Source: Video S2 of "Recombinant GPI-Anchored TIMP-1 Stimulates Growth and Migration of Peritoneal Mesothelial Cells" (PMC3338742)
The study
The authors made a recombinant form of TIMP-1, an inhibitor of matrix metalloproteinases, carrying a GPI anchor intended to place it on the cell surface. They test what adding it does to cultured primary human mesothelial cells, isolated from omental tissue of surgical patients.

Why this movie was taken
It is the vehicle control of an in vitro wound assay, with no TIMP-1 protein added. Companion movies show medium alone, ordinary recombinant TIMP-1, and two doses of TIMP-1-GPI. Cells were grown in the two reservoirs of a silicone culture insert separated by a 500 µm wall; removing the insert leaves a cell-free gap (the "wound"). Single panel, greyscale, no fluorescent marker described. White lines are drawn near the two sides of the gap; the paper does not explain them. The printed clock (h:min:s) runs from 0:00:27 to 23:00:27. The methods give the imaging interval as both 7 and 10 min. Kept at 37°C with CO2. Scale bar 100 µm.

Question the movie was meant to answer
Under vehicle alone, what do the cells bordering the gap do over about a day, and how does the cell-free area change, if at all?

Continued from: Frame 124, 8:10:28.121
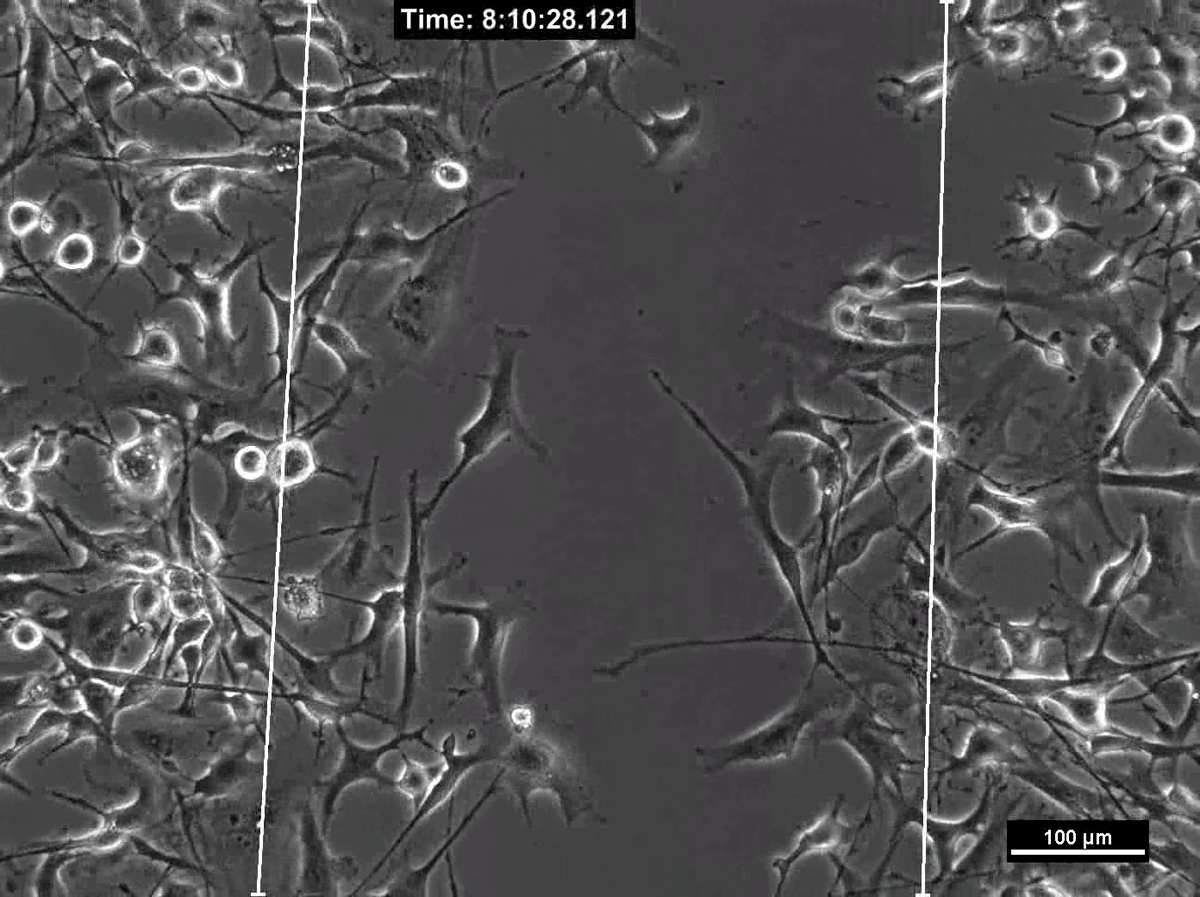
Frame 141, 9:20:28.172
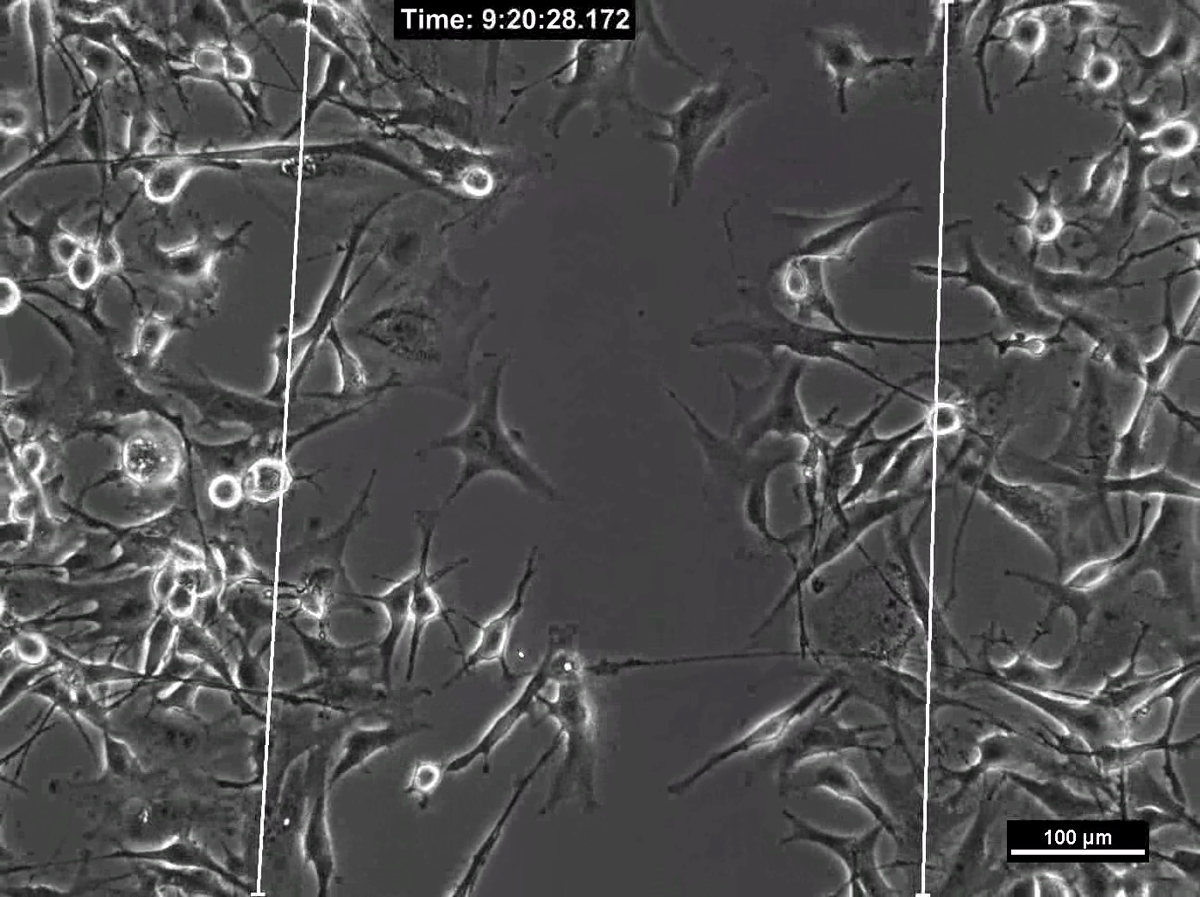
The edge cells come tip to edge across the gap for the first time, yet a single thread does not close it. At 9:00 the slender far-side process lies within about 10 µm of the near-side cell that had spread from beyond the field, and at 9:10-9:20 they touch or nearly touch. The process had largely stopped extending; the near-side cell closes the distance, mostly by moving along the gap toward the tip. It carries the damaged chain tip with it, which swells out a clear bleb from 8:20 and sits just where the process arrives. The process may therefore be meeting a dying cell as much as a living edge, and no junction can be inferred.

Elsewhere, cells let go and change polarity. The long far-side spindle loses its lower anchorage and shortens into a broader cell, its tip drawing back about 15 µm. The near-side cell below the leaderless stretch frees its tail and becomes star-shaped with little net advance, as often happens when no single front dominates.

The upper far-side cluster re-spreads, with one flattened cell gaining about 40 µm. More cells also spread in the upper gap, but broad bare areas remain on both sides of this meeting point.

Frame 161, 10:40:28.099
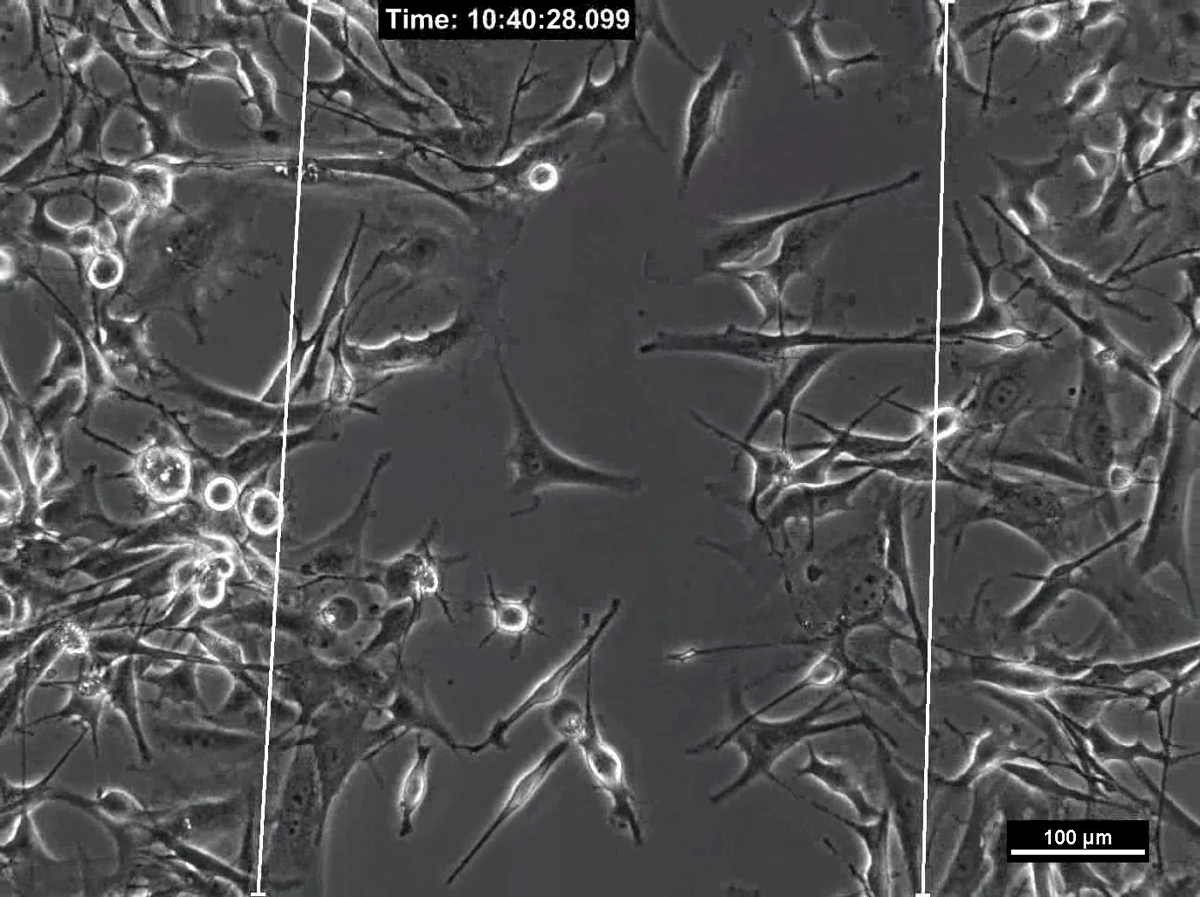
The single crossing fails, so the first contact probably never matured into a strong adhesion. The slender far-side process stays at or very close to its partner until about 10:00, while that cell narrows and moves off along the gap. By 10:10 the two are apart, and the process then withdraws: its tip ends about 60 µm back, with roughly 40 µm lost in the last 20 minutes. Meanwhile a neighbour of the partner stretches past the meeting point as an oblique spindle, its trailing end near a process from the near border.

Higher up, cells still advance. The star-shaped near-side cell regains a dominant front: its tip gains about 60 µm, reaching roughly 265 µm past the former wall, while its body follows more slowly. A far-side spindle extends about 50 µm, but their tips remain about 100 µm apart along the gap.

Elsewhere, a near-side spindle rounds within about 40 minutes, leaving spiky processes, without dividing by 10:40, while a rounded neighbour elongates again. The cell that blebbed at the near border becomes a clear, swollen sphere at 10:30, as uncleared apoptotic cells do in other cultures (PMC5216131). Cells therefore keep exchanging coverage, and the gap remains open.

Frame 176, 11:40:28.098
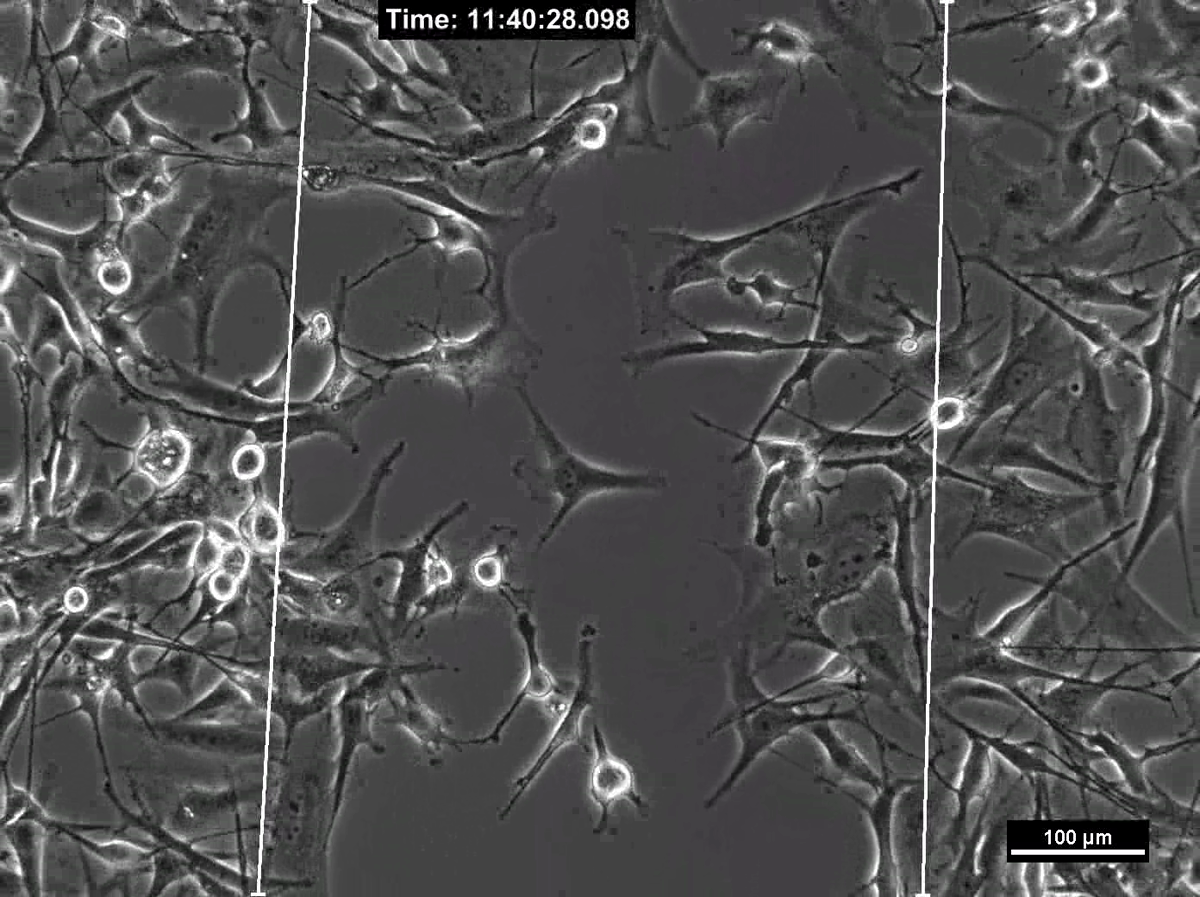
The edge cells narrow the upper gap to about 50-70 µm in places but lose ground lower down, so closure is becoming more uneven. The star-shaped near-side cell separates from its upper neighbour; its body then moves about 30 µm while its tip gains only about 20 µm, as expected when contraction brings the body up behind an established front. Opposite, a far-side cell re-spreads a broad front roughly 40-60 µm inward. The far-side spindle's tip barely advances while its long tail releases and shortens.

Coverage behind these fronts is thin. A broad near-side cell draws into an arch anchored at its ends, opening bare surface behind it, probably through contractile tension.

Lower down, the slender process that made the failed bridge retreats slowly until 11:10, then leaves the gap by 11:20, suggesting its last anchorage gave way. One spindle rejoins the near border and another rounds within 20 minutes. The previously rounded cell drifts about 40 µm, still undivided.

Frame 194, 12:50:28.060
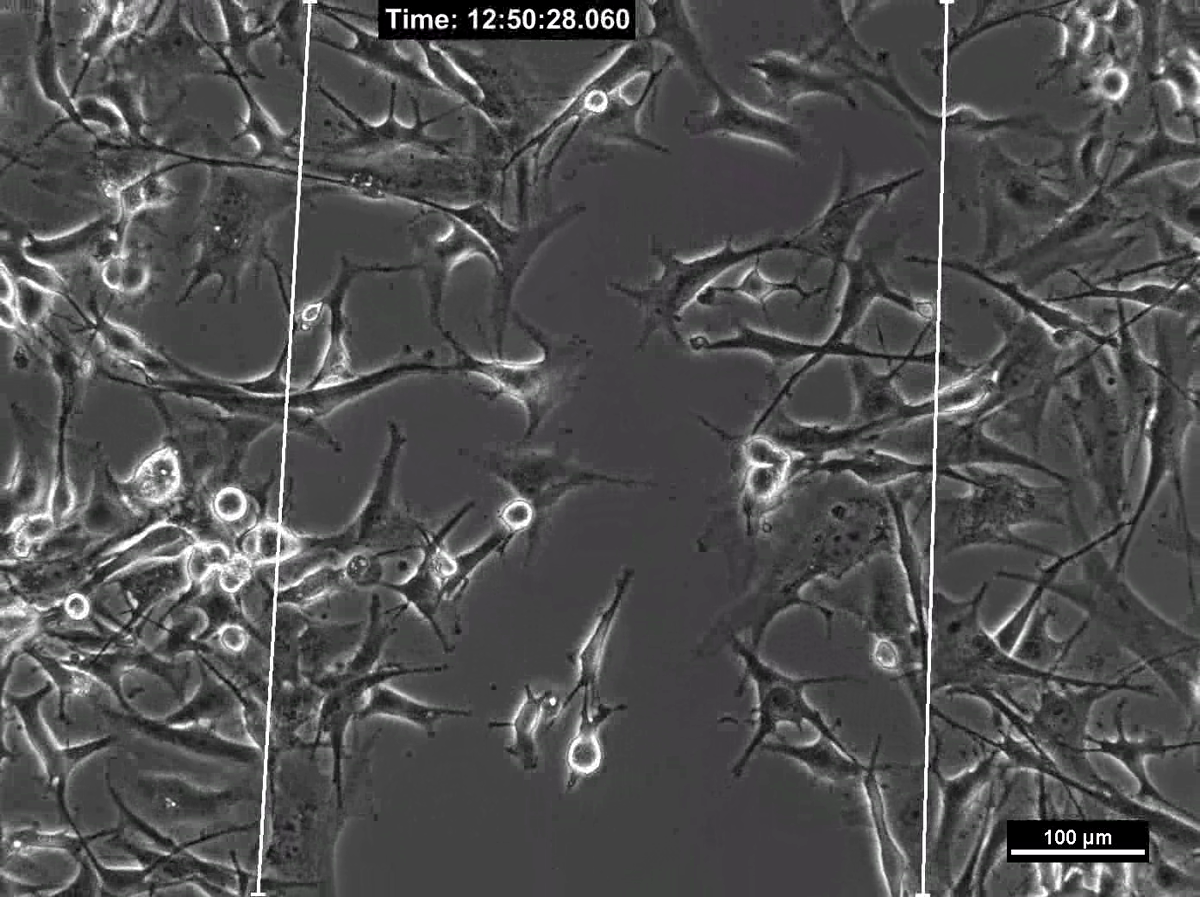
The edge cells trade ground rather than close the gap: near-side gains are largely cancelled by far-side losses, leaving about 50-60 µm at the narrowest points. The near-side cell above the star-shaped one advances roughly 30-40 µm behind a thin lamella while a long spindle stretches up to join its rear, making a loose chain.

Opposite, the far-side spindle holds its tip until 12:40, then loses about 50 µm within 10 minutes, ending in a knob. A fast recoil after long stasis suggests tip adhesions failed under tension. Its upper neighbour's broad front shrinks into spikes.

The star-shaped cell flattens and its body slides back about 20 µm, so it too has stopped leading. The drifting round cell moves about 45 µm to meet it, still undivided. Lower down, a cell drops its link to the near border and shortens, leaving a three-cell island. At the far border, a round cell re-spreads into a spindle, again showing that rounding is reversible.

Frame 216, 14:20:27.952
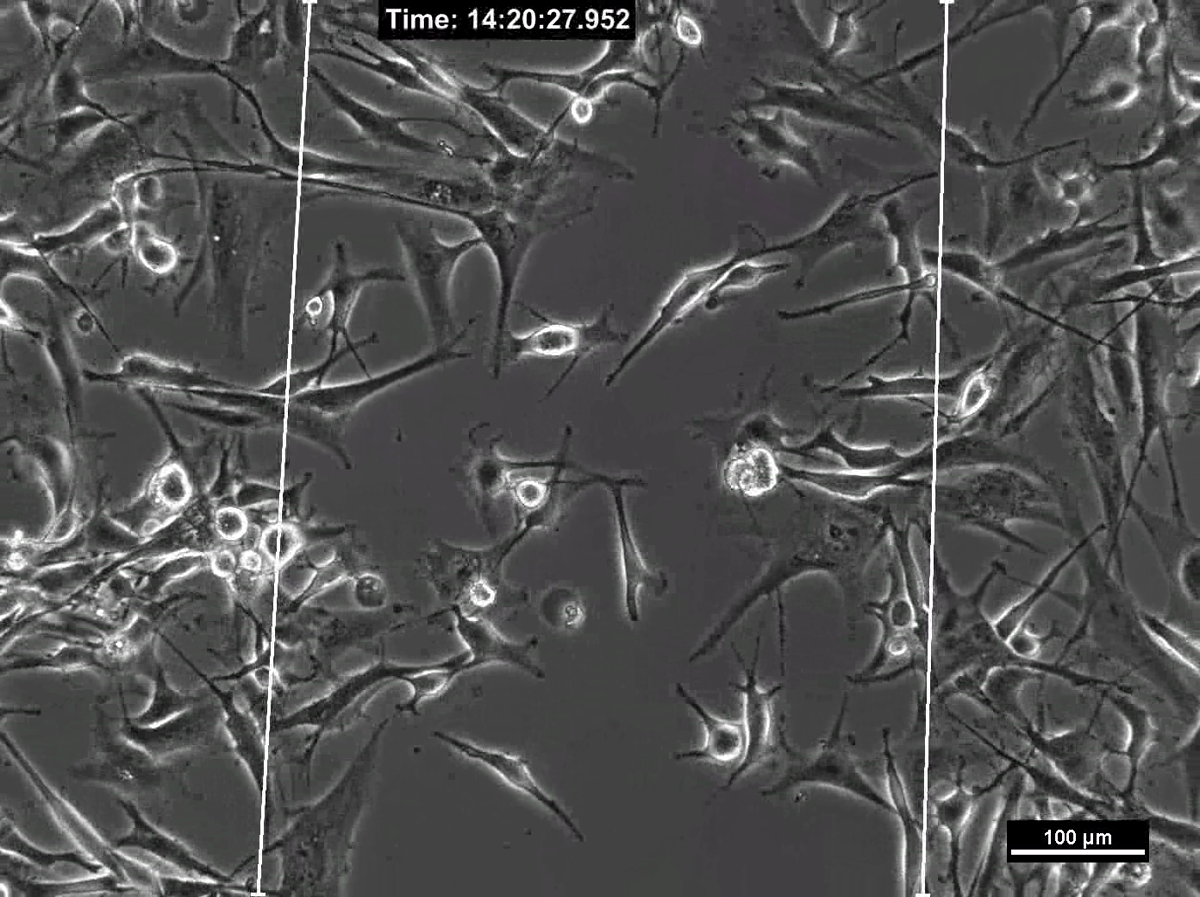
The cells are redistributing and swapping partners rather than closing the gap. The three-cell island disperses: its rounded cell crawls roughly 100 µm to a far-side neighbour, drawing out a process to its old partner that lets go between 13:50 and 14:00. It stays undivided, so a rounded cell can still move and pull. The freed spindle shifts about 60-65 µm the other way and its tip touches the star-shaped cell's process by 14:00, while the third elongates alone in the open lower gap.

Higher up, the loose near-side chain breaks around 14:00. Its leader contracts into a compact, phase-bright body and the spindle behind recoils, as if tension exceeded their adhesion. Opposite, the spiky front slims into a spindle whose tip comes within about 30 µm of that leader, without clear contact. The knobbed spindle retracts another 60-70 µm.

Near the far border, a spread cell wrapped around a rounded group pulls in between 14:00 and 14:10 and blebs, then joins the group as a lobed, granular mass; it may be dying, although the blebs are already fewer by 14:20. A translucent, process-free body appearing at 13:30 is probably a dead cell.

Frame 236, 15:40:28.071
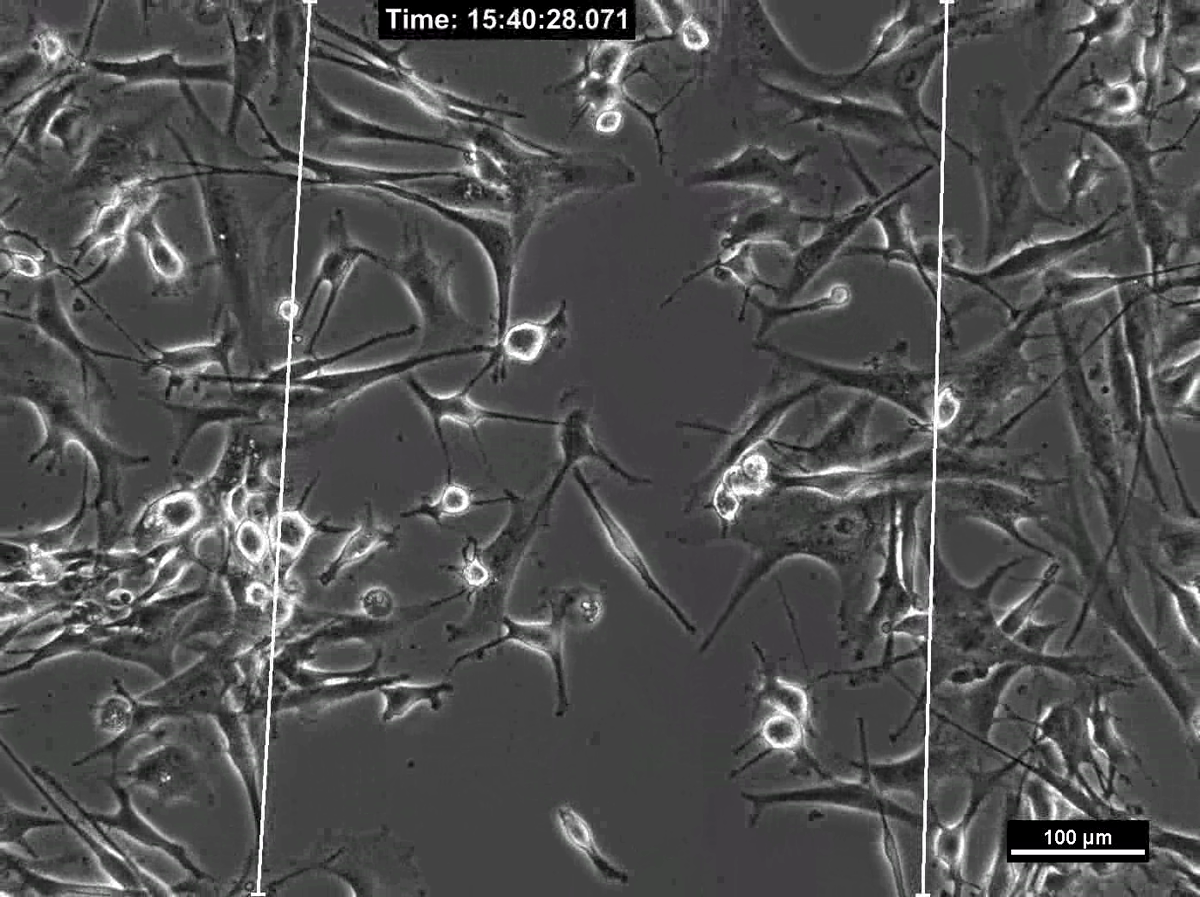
The cells come close to spanning the gap again, now through a chain of loosely touching cells rather than an advancing sheet. The mid-gap spindle swings its lower tip about 45 µm toward the far side and by 15:00 lies roughly 10-15 µm from a far-side process, where it stays. Behind it, stretched cells link back almost to the near border, but junctions cannot be confirmed. Higher up, a far-side cell re-spreads inward, narrowing that space to about 40 µm.

Other approaches fail. The far-side spindle facing the compact leader pulls back about 80 µm between 14:40 and 15:00, probably through adhesion failure under tension. The leader rounds and retreats to meet the re-extending spindle behind it.

The lone lower spindle travels about 70 µm and shortens by half, mostly after 15:10, as its tail evidently releases. Nearby, a broad near-side cell collapses, reopening surface. Two far-side neighbours retreat and round together, so this pair is not a division.

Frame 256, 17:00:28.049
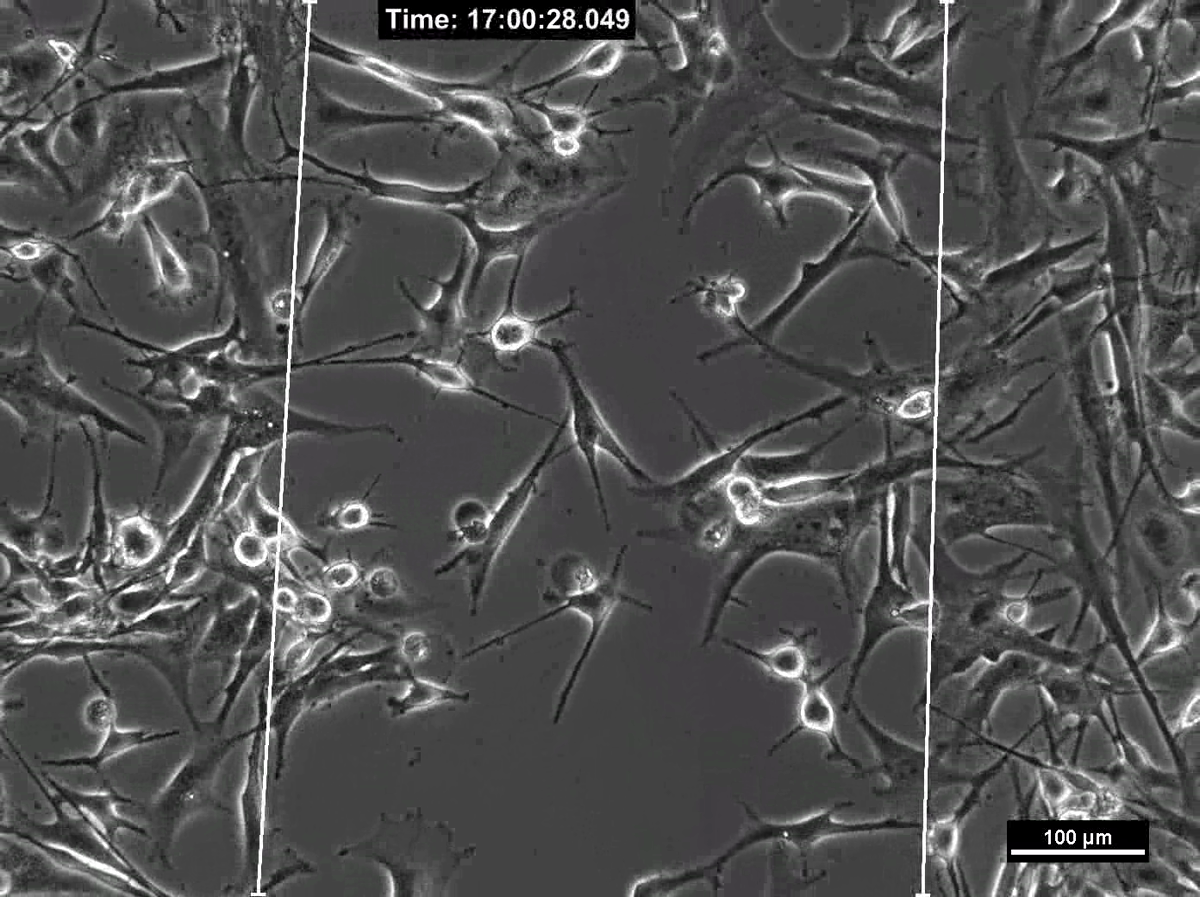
The cells bridge the middle of the gap, but through a different partner from the one that had come closest. The mid-gap spindle lets go of its far-side position between 15:50 and 16:00, then shortens back and draws up against the branched cell above it, probably by contraction after its tip adhesions failed. By about 16:20-16:30 that branched cell's other arm meets a pointed far-side front that has advanced about 40 µm. They still touch at 17:00, and a thin process links the branched cell toward a spindle tied to the near border, so this is a chain of single cells whose junctions remain unproven.

Higher up, a broad, thin cell spreads in, leaving only about 30-40 µm bare there, while the lower gap stays wide.

Cells are also failing. One rounded cell loses its tether and retreats about 80 µm toward the near border, and another swells into a translucent blister by 17:00, more consistent with dying than dividing.

